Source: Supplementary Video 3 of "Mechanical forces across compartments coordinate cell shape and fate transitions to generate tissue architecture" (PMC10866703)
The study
The authors study how the hair follicle placode, a local thickening of the embryonic mouse epidermis, takes shape. They combine live imaging of whole embryos, mechanical measurements, genetics and modelling.

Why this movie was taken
It is part of the description of tissue movements in intact, untreated embryos at embryonic day 15.5, seen from the side. Cell membranes carry membrane-targeted Tomato (R26R mT/mG mice; shown in grey). The view is an optical cross-section cut from a 3D spinning-disk time-lapse (×40 water objective), with the epidermis above and the dermis below; the placode is not labelled in the frames. Top: membranes. Middle: the same image with particle image velocimetry (PIV) vectors (green arrows: local direction and size of movement). Bottom: strain rate magnitude as a colour map with black vectors; no colour scale is visible. The first frame has no vectors or colour map, only the membrane image in all three panels. Red crosses mark the mask excluding the dermis from PIV. Six frames, 10 min apart, clock 00:00 to 00:50 (h:min). Scale bar 20 µm.

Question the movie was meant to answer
How, if at all, do the epidermal tissue and its cell outlines move and deform in side view over this period, and where?

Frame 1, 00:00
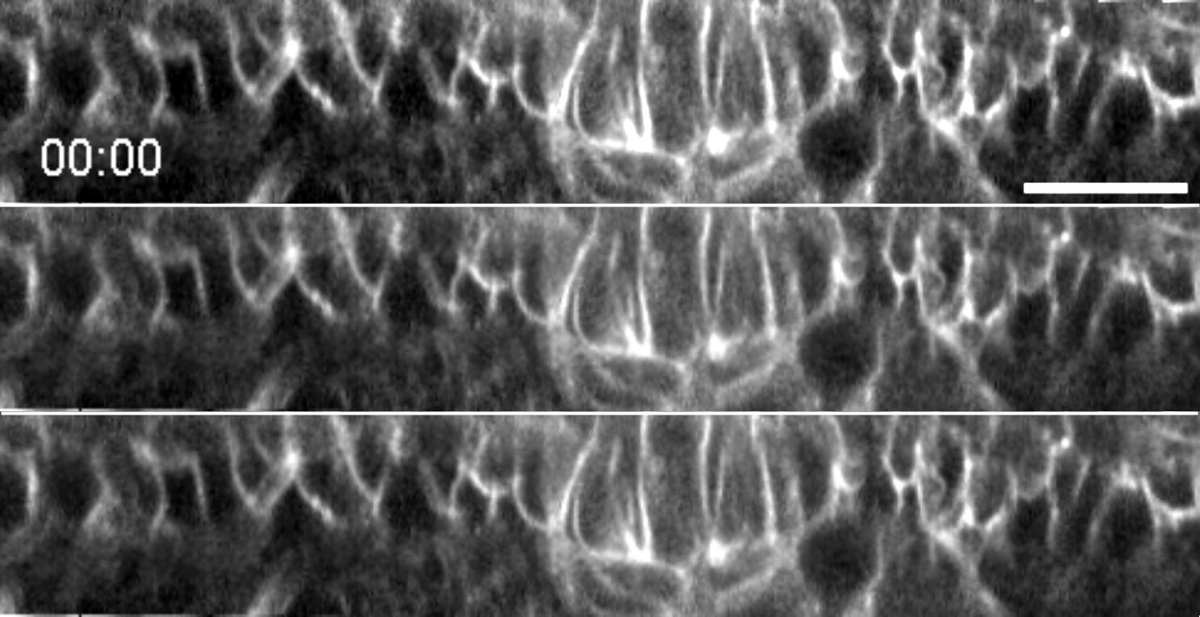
The system is embryonic mouse skin at the stage when hair follicles are being laid down: a basal epidermal sheet under suprabasal layers, resting on a basement membrane over fibroblast-rich dermis. From other work, Wnt and Eda signalling in the epidermis, in exchange with the dermis, which gathers into a condensate below, specifies placodes. Their cells then crowd, elongate and push downward, with little need for local proliferation. Forces could come from actomyosin contraction within the placode, from pressure of surrounding epithelium, or from remodelling of the matrix and dermis.

Here a placode has probably already begun to form. A cluster about 30 µm wide contains tall, narrow cells with closely spaced lateral membranes, splayed at its edges, and its base lies deeper than that of neighbouring epidermis, where basal cells are shorter and more irregular. Membrane Tomato is concentrated at some basal ends. Flattened cells cup the underside; they could be condensate fibroblasts, but a membrane label cannot establish identity.

One time point shows shape, not motion. The coming vectors and strain rates will test whether cells flow toward or down into this cluster, and whether deformation concentrates inside it, at its margins or in the flanking epidermis.

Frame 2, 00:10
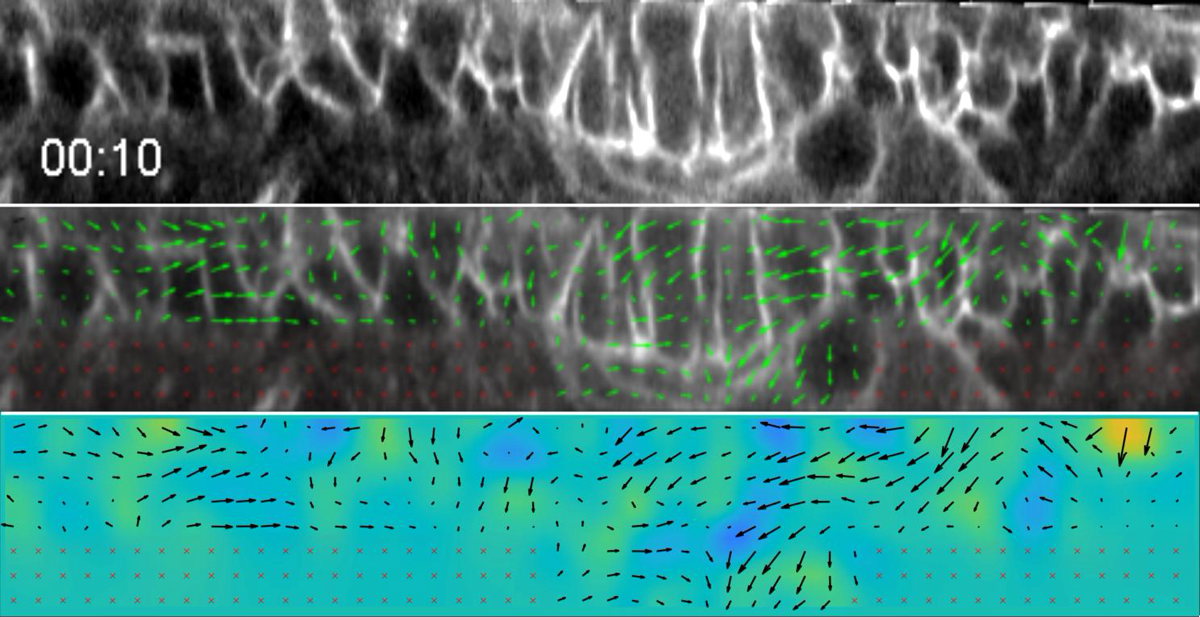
The epidermis on both sides of the cluster is moving inward, and the presumptive placode is starting to narrow and, on one side, to sink. On the far flank, vectors point toward the cluster but fade before reaching it. On the other side, a longer, more continuous stream runs inward and downward through the placode margin and much of its upper part. There the base drops by roughly 0.6-0.9 µm, while the base on the opposite side stays level and only slides inward. Such opposed directions cannot come from uniform drift.

The cells stay columnar, and the membranes bounding the central group come 0.5-1 µm closer at mid-depth. The strain map follows lateral stretch minus vertical stretch in the vectors, so its low extreme, strongest where the descending stream meets the opposite flow above the base, marks tissue narrowing sideways relative to its height. It does not by itself report loss of area. The strong spot at the distant upper edge may be a boundary effect.

Inward flow coupled to one-sided basal deepening fits active placode contraction, pushing by surrounding epithelium, or squeezing by the dermal cells around it. One interval cannot separate these.

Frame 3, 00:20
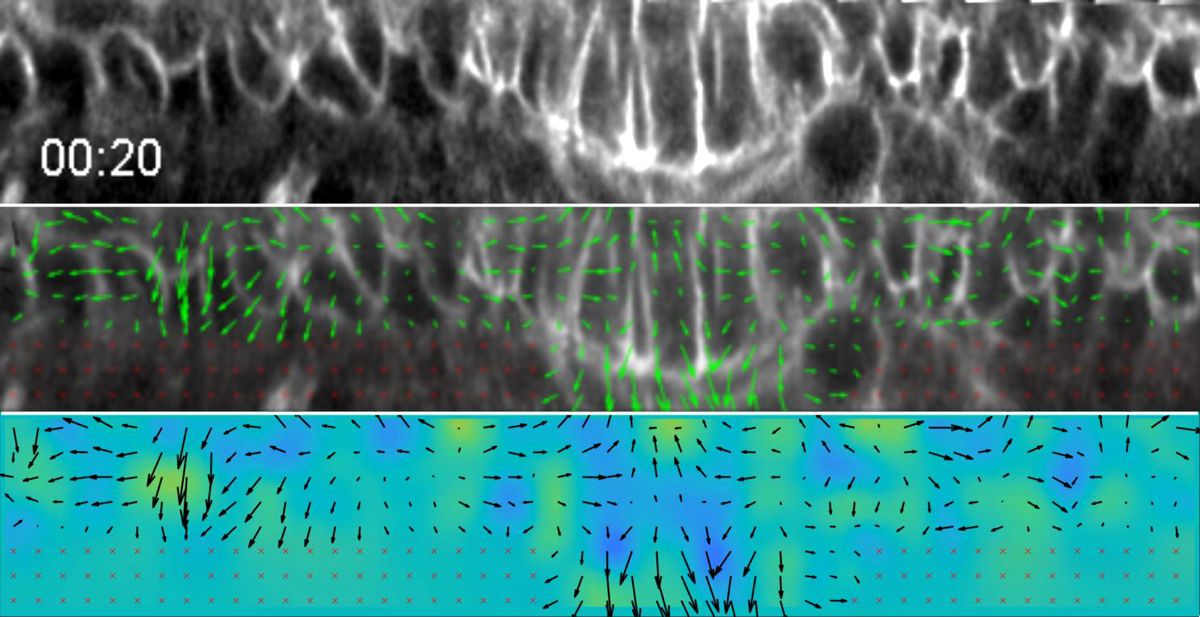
The presumptive placode is now narrowing while its base pushes down. The membranes bounding its central cells come about 1.5 µm closer at all but the uppermost depths, and the basal ends drop by 1-2 µm, with the longest vectors at the base while those in the upper centre point weakly upward. Narrowing with basal extension is what cells of roughly constant volume should do, rather than the whole cluster sinking as a block. The lengthening is less certain than the narrowing: the apical ends lie outside the view, and near-vertical membranes report vertical motion poorly.

The low end of the strain map, which marks sideways narrowing with vertical stretch, now fills the placode and is strongest just above the basal ends, where slow and fast tissue meet. The membrane-rich basal foci are broader, perhaps from crowded or folded membrane. One focus now lies under a different lateral membrane, so its shorter distance to the other does not show that two fixed points approached. Flattened cells outlined under the base at 00:10 are no longer distinct, so a plane shift may contribute.

The far-flank inward flow did not persist: much of the distant epidermis now moves outward or downward. Sustained long-range pushing looks less likely, and forces generated within or beside the placode more likely, though motion alone cannot locate them.

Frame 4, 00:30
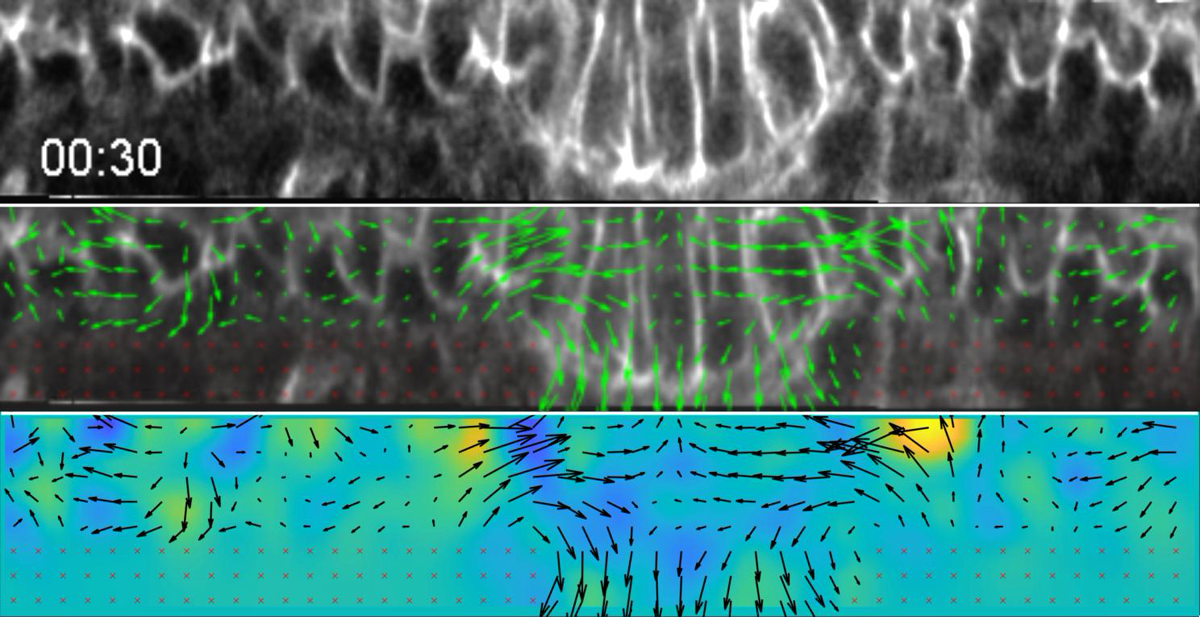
The placode narrows most strongly now, through its upper two-thirds, while its base keeps descending. The central cell group loses about 2 µm of width in its upper half but only about 0.5 µm near the base, which drops another 1.5-2 µm. Inward flow comes from both margins, fades in the middle, turns downward along the sides and fans slightly outward at the base, as if cell volume squeezed above were displaced basally. One marginal cell with a broad, oval body now tapers to a deeper basal tip.

The strain map supports this: the sign for sideways narrowing with vertical stretch fills the placode, more strongly than at 00:20. At one upper margin it abuts the opposite sign, where tissue just outside widens as it accelerates inward; at the other margin the outer widening is strong but its inner partner weak. Pulling by the placode or its rim would produce this, but so could other changing forces, and neither tension nor myosin is shown.

Caution is needed at the margins. Cell outlines on one side are blurred, and a rounded dermal profile beneath the other has lost its sharp edge, so the optical plane has probably shifted and the largest marginal vectors may be exaggerated. The distinct lateral membranes inside the placode make its narrowing more secure.

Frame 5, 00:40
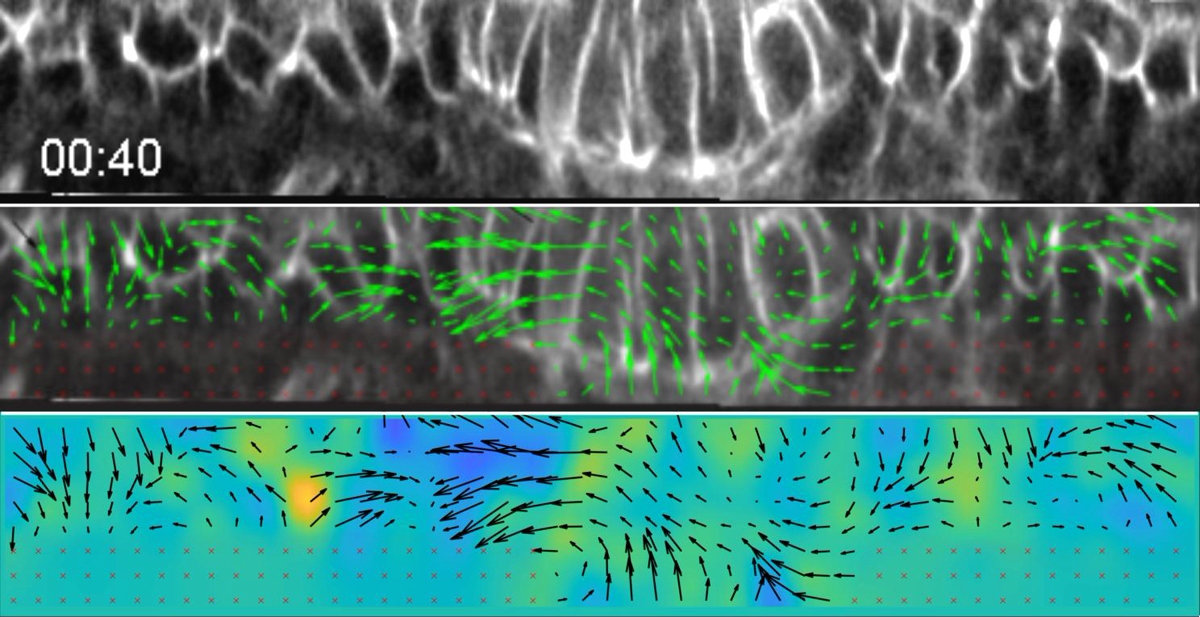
The placode has partly recoiled: its base, which had been descending, rises by about 1 µm, and its upper two-thirds widen by about 1 µm while the width near the base hardly changes. The strain map changes sign across the placode, from narrowing with vertical stretch to widening with vertical shortening. Basal advance is therefore not steady; elastic resistance from basement membrane or dermis could push back, although a weaker upward shift in the distant flanks suggests that some of the rise is shared motion. The cells remain columnar.

One side of the placode moves outward and meets epidermis still flowing inward. The strongest sideways narrowing now lies at that margin, and the opposite sign lies where flow separates, about three cells farther out. The other side moves inward mainly at its base.

Several slender, tilted cells stand out at the converging margin. Thin outlines were already there at 00:20 and were blurred at 00:30, so they have probably come back into focus rather than just been squeezed into shape, and the same plane change could mimic part of the outward motion. The tissue that widened just outside this margin at 00:30 now narrows, so its state was transient. Pulsatile contraction is possible, and pushing by near neighbours cannot be excluded.

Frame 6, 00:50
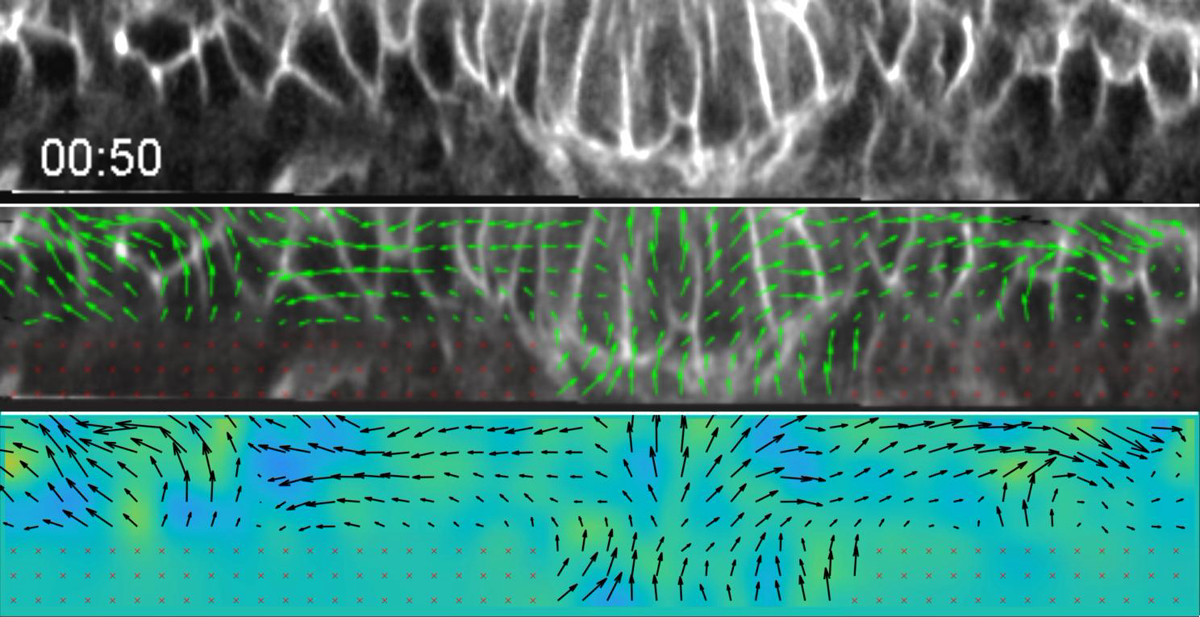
The placode continues to widen and rise. Its central cell group gains 1-2 µm of width, most near the top, and its base retreats by another 0.7 µm or so. Upper vectors spread outward in both directions and vectors at the basal edges tilt slightly inward, reversing the sideways flow of 00:30. The vertical part is not a mirror image: the upper centre moves up as well as the base, so the cluster rises partly as a unit and clear shortening is not shown. The strain map agrees, near neutral in the upper placode and mildly toward widening with shortening only around the base.

The outward movement is not confined to the placode. It runs through both flanks, reversing the inward stream of 00:40, and the converging margin has dissolved. Steady inward pushing by neighbours therefore looks unlikely, while common upward motion or a small tilt of the tissue could add to the rise but would not easily give opposed sideways flows.

The oval marginal profile has lost its rounded shape, and a faint line now runs lengthwise through its place, perhaps a membrane from division or a neighbour entering the plane. A lateral membrane also forks near the base, perhaps a basal tip wedging between neighbours. The cells remain columnar over a cupped base; actomyosin pulses against elastic resistance are one possible cause, and fifty minutes does not establish lasting invagination.

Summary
The epidermis is a basal sheet over dermis, and a presumptive placode about 30 µm wide stands out as tall, narrow cells bulging below their neighbours. At 00:10 flow converges on it, more continuously from one side, and its base starts to sink on that side. At 00:20 it narrows and its base drops 1-2 µm while the distant epidermis partly reverses. At 00:30 its upper two-thirds narrow most and the base drops again, coupled as expected if cells roughly conserve volume. Its central cell group has by then gone from about 23 to 19 µm wide in the upper half. At 00:40 it widens by about 1 µm and the base rises about as much, while one margin narrows between opposing flows. At 00:50 it widens further and rises partly as a unit, as outward flow spreads through both flanks. The recoil is incomplete: the group regains its starting width near the top but stays 1-2 µm narrower lower down, and the base, flatter at 00:00, ends as a cup roughly 1.5-2 µm deeper, although plane shift could explain some of this. Actomyosin pulses against elastic resistance could cause these changes, but so could the surrounding dermis; in the same study's ablation movie, the fibroblast ring around an E15.5 placode recoils when cut. Neither myosin nor force is visible here.

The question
Partly answered. The presumptive placode and its margins show the most coordinated deformation: narrowing above with basal descent (building from 00:10 to 00:30), then widening with basal ascent (00:40 and 00:50). The strain map has no scale, but it follows lateral minus vertical stretch in the vectors, not area change. It shows narrowing with vertical stretch in the placode until 00:30, the opposite at 00:40, and little in its upper part at 00:50. Its extremes lie at the upper margins at 00:30 and at one margin and its flank at 00:40. The flanking epidermis also moves, but in changing directions, so sustained long-range inward flow is not supported. Blurred or changed outlines at the margins and in the dermis around 00:30 point to a plane shift, so the largest marginal vectors are the least secure. Apical ends are out of view, so total cell height cannot be measured. One placode and five intervals cannot establish lasting invagination, periodic pulsing or the source of force.

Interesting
First, membrane-rich basal foci persist throughout, but one changes from one lateral membrane to the next between 00:10 and 00:20, so their spacing (roughly 7-10 µm, without a steady trend) does not show constriction. They could be folded or crowded membrane; confidence is low, and saturation hides brightness changes. Live myosin and basement-membrane reporters, with laser ablation of the foci, would test this.

Second, slender, tilted cells at one margin are faint at 00:20, blurred at 00:30 and clear at 00:40 and 00:50. They are probably existing cells coming into focus, though neighbours joining the placode remain possible; confidence is low. Tracking cells in the full 3D stack with a placode fate reporter would distinguish these.

Third, a cell at the opposite upper margin has a rounded outline by 00:20, is oval at 00:30 and 00:40, and at 00:50 gives way to narrower profile with a faint lengthwise line. It might be mitotic rounding followed by division: the study's E15.5 nuclear movie marks dividing cells in and around a placode. A plane shift is equally possible. A forked membrane near the base at 00:50 may be a basal tip wedging between neighbours. Confidence is low for both; nuclear labelling, mosaic membrane labelling and faster 3D imaging would test them.

